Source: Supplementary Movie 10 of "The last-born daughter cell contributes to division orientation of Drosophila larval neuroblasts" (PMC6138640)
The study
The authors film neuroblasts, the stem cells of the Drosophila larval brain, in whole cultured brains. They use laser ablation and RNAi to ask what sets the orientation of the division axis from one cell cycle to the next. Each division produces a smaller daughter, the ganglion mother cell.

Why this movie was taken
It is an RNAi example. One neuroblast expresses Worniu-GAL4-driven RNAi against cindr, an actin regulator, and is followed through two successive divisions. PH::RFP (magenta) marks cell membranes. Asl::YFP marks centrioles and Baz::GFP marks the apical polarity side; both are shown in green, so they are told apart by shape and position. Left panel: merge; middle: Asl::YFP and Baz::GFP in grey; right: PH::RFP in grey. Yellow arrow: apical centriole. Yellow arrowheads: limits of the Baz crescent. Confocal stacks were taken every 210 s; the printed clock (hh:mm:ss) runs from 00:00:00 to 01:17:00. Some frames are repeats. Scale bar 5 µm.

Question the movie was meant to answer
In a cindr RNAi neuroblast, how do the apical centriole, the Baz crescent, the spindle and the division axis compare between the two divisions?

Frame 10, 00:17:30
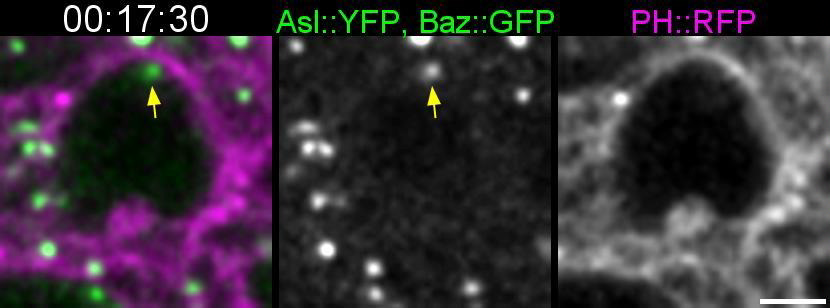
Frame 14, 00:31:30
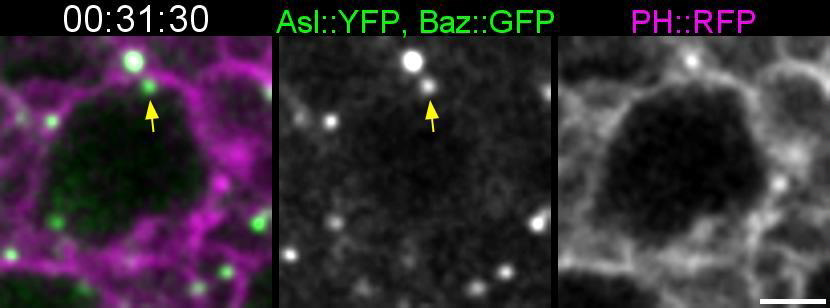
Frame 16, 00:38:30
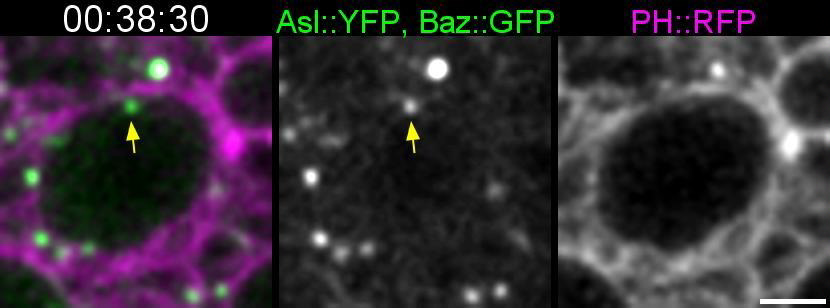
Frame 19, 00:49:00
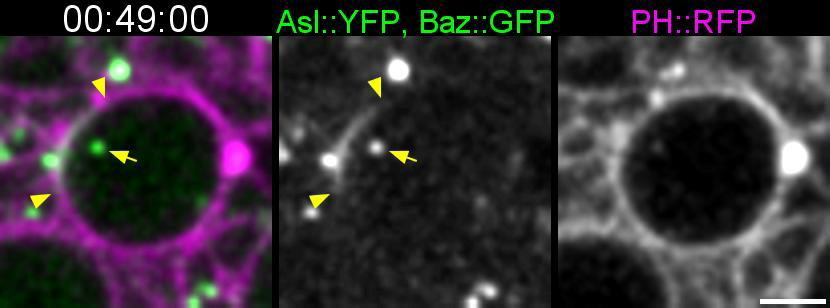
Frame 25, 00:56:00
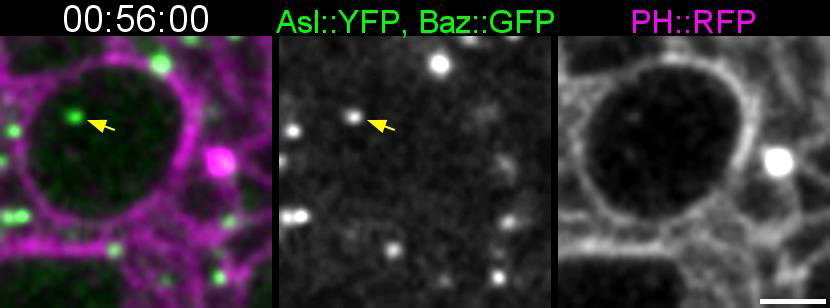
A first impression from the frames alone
The first GMC interface may migrate around the neuroblast, so the new axis could follow a displaced cue. Seen: the PH::RFP knob lies almost directly opposite the old apical pole at 00:17:30. The residual bulge then appears roughly 10 degrees round the cell at 00:31:30 and about 20 degrees at 00:35:00. A diffuse thickened membrane patch lies roughly 45 degrees round at 00:42:00, just before Baz returns. The second presumed GMC forms about 60-70 degrees round in the same direction. The notes treat the bulge as vanishing in place by 00:38:30. Established: cindr encodes an actin- and adhesion-linked adaptor, and the study's films show Cindr::GFP at this interface. Inference: the neuroblast may still place Baz roughly opposite its last GMC contact, while weakened anchorage lets that contact slide. Axis memory would then be intact in the neuroblast-GMC frame and lost only in the tissue frame. The identity of the fading bulge and the later patch as one structure is uncertain.

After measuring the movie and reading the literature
Did the daughter contact shift? Not established
In one fly brain stem cell lacking the actin regulator cindr, the fading dent beside its last daughter reads about 20-30 degrees nearer to the next division side, but a normal cell shows late shifts of similar size, so neither true sliding nor any steering of the next division is established.

The tests this idea needs cannot be run here: following the first GMC in 3D until polarity returns, and doing so in several cindr RNAi cells. There is one cell, one displayed plane and no midbody marker. A control comparison that could be run came out against the idea.

A fly neuroblast normally buds each daughter (GMC) beside the last. The source paper shows in control cells that when the last GMC moves, the next division follows it. In cindr RNAi the axis wanders, and the paper draws the GMC unmoved with its signal lost. The first reader asked whether, in this cell, the contact itself had moved.

The dent at that contact reads 174-188 deg from 10 to 28 min, then 157, 150 and 148 deg, whatever segmentation setting is used. The second daughter's dent appears at 116 deg and stays. So the image feature exists in 1 of 1 cindr cells. But about a fixed centre the change shrinks to one step of about 19 deg, without further progress. Only 1 of 3 shifted dents is larger than unrelated dents on the same cell. And in the normal cell of Movie 2 the same detector gives shifts of about 20 deg, including one as the dent fades. One result favours real movement: at 31:30 a compact knob is still visible, and the centriole angle has not changed at that step.

The later links are weaker. At 42 min there is no measurable dent, and the supposed thick patch is not brighter than the rim around it. A neighbouring cell seems to be there already. The last dent reading is about 18 deg from the anaphase axis, but 28-42 deg from the point opposite the new Baz crescent, and it was lost 7 min before Baz returned.

Other films do not rescue it. Movie 5 hints at interface and axis shifting together, on poor segmentation. In Movie 6 the interface stays while the axis turns to about 75 deg.

The general idea is published, and the Discussion allows whole-cell rotation. Fig. 6 shows a displaced progeny cell in fixed cindr RNAi brains, attributed to misplaced divisions; Supplementary Fig. 4 tests centriole displacement only for flare. The GMC-to-axis angle was, by the authors' account, measured only in Fig. 1. That angle in cindr RNAi is the one open question. My judgement: fading, cell shape and section effects are the likeliest source of the shift; sliding that steers the axis is possible but unlikely, at 12%.

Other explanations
1. Real rearrangement of the basal contact, without steering the axis. About 25%. For: step at 31:30 with a stationary centriole angle; neighbouring tissue moves unequally (lower-left patch about 40-50 px left, lower-right about 8-11 px right and 20 px up). Against: one strong time point; control excursions of similar size.

2. The last GMC contact slides and Baz forms opposite it (first reader's reading). About 12%. For: correct direction and order; 18 deg from the anaphase axis, near the paper's control beta of 14 +/- 7. Against: 28-42 deg from the point opposite Baz; lost 7 min before Baz returns; GMC not identified; no further movement about a fixed centre after 31:30; Movie 6 counter-example.

3. Rolling of the whole neuroblast, which the authors say they cannot exclude. About 8%. For: the centriole turns from 18 to 5 deg by 38:30. Against: it does not turn at the dent's step.

The authors' mechanism (cue lost, GMC unmoved) is compatible with the best explanation and is not tested by this movie.

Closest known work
Nearest, opened: PMC6138640 (source paper). Same: the axis follows a displaced last-born GMC; rotation or adhesion offered as alternatives. Differs: shown in control cells; not measured in cindr RNAi. What is left as new is only the question of beta in cindr RNAi.

PMC8174105 (opened by keyword passages). Same: progeny contacts at the basal membrane move apically in early prophase and relax in anaphase, an ordinary reason for contacts to shift near mitosis. Differs: no cindr RNAi; passages seen do not address axis memory.

PMC6524966, PMC8641948 (search abstracts only): actin-dependent cortical flows polarise Par proteins; no GMC displacement in the abstracts.
PMC10635556 (search abstract only): differential adhesion organises stem cell niches; no division-axis or cindr result in the abstract.

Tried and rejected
- Claim that the shift exceeds control scatter: withdrawn after dense sampling of Movie 2.
- Gradual migration: about a fixed centre it is one step of about 19 deg with no later progress.
- 42:00 patch as a thickened interface: not brighter than neighbouring rim.
- Patch correlation for identity: ambiguous.
- PH body and green dot as fixed landmarks: picks switch objects and do not move together.
- Pure rigid rolling for the 28:00-31:30 step: centriole angle unchanged.
- Leaked segmentations in Movies 8 and 6 not used for angles. Movie 2 masks also leak in some frames; this may widen its scatter.
- Could not be run: 3D tracking of the GMC or midbody, and beta across cindr RNAi cells (single-plane film, one cell, no midbody marker).

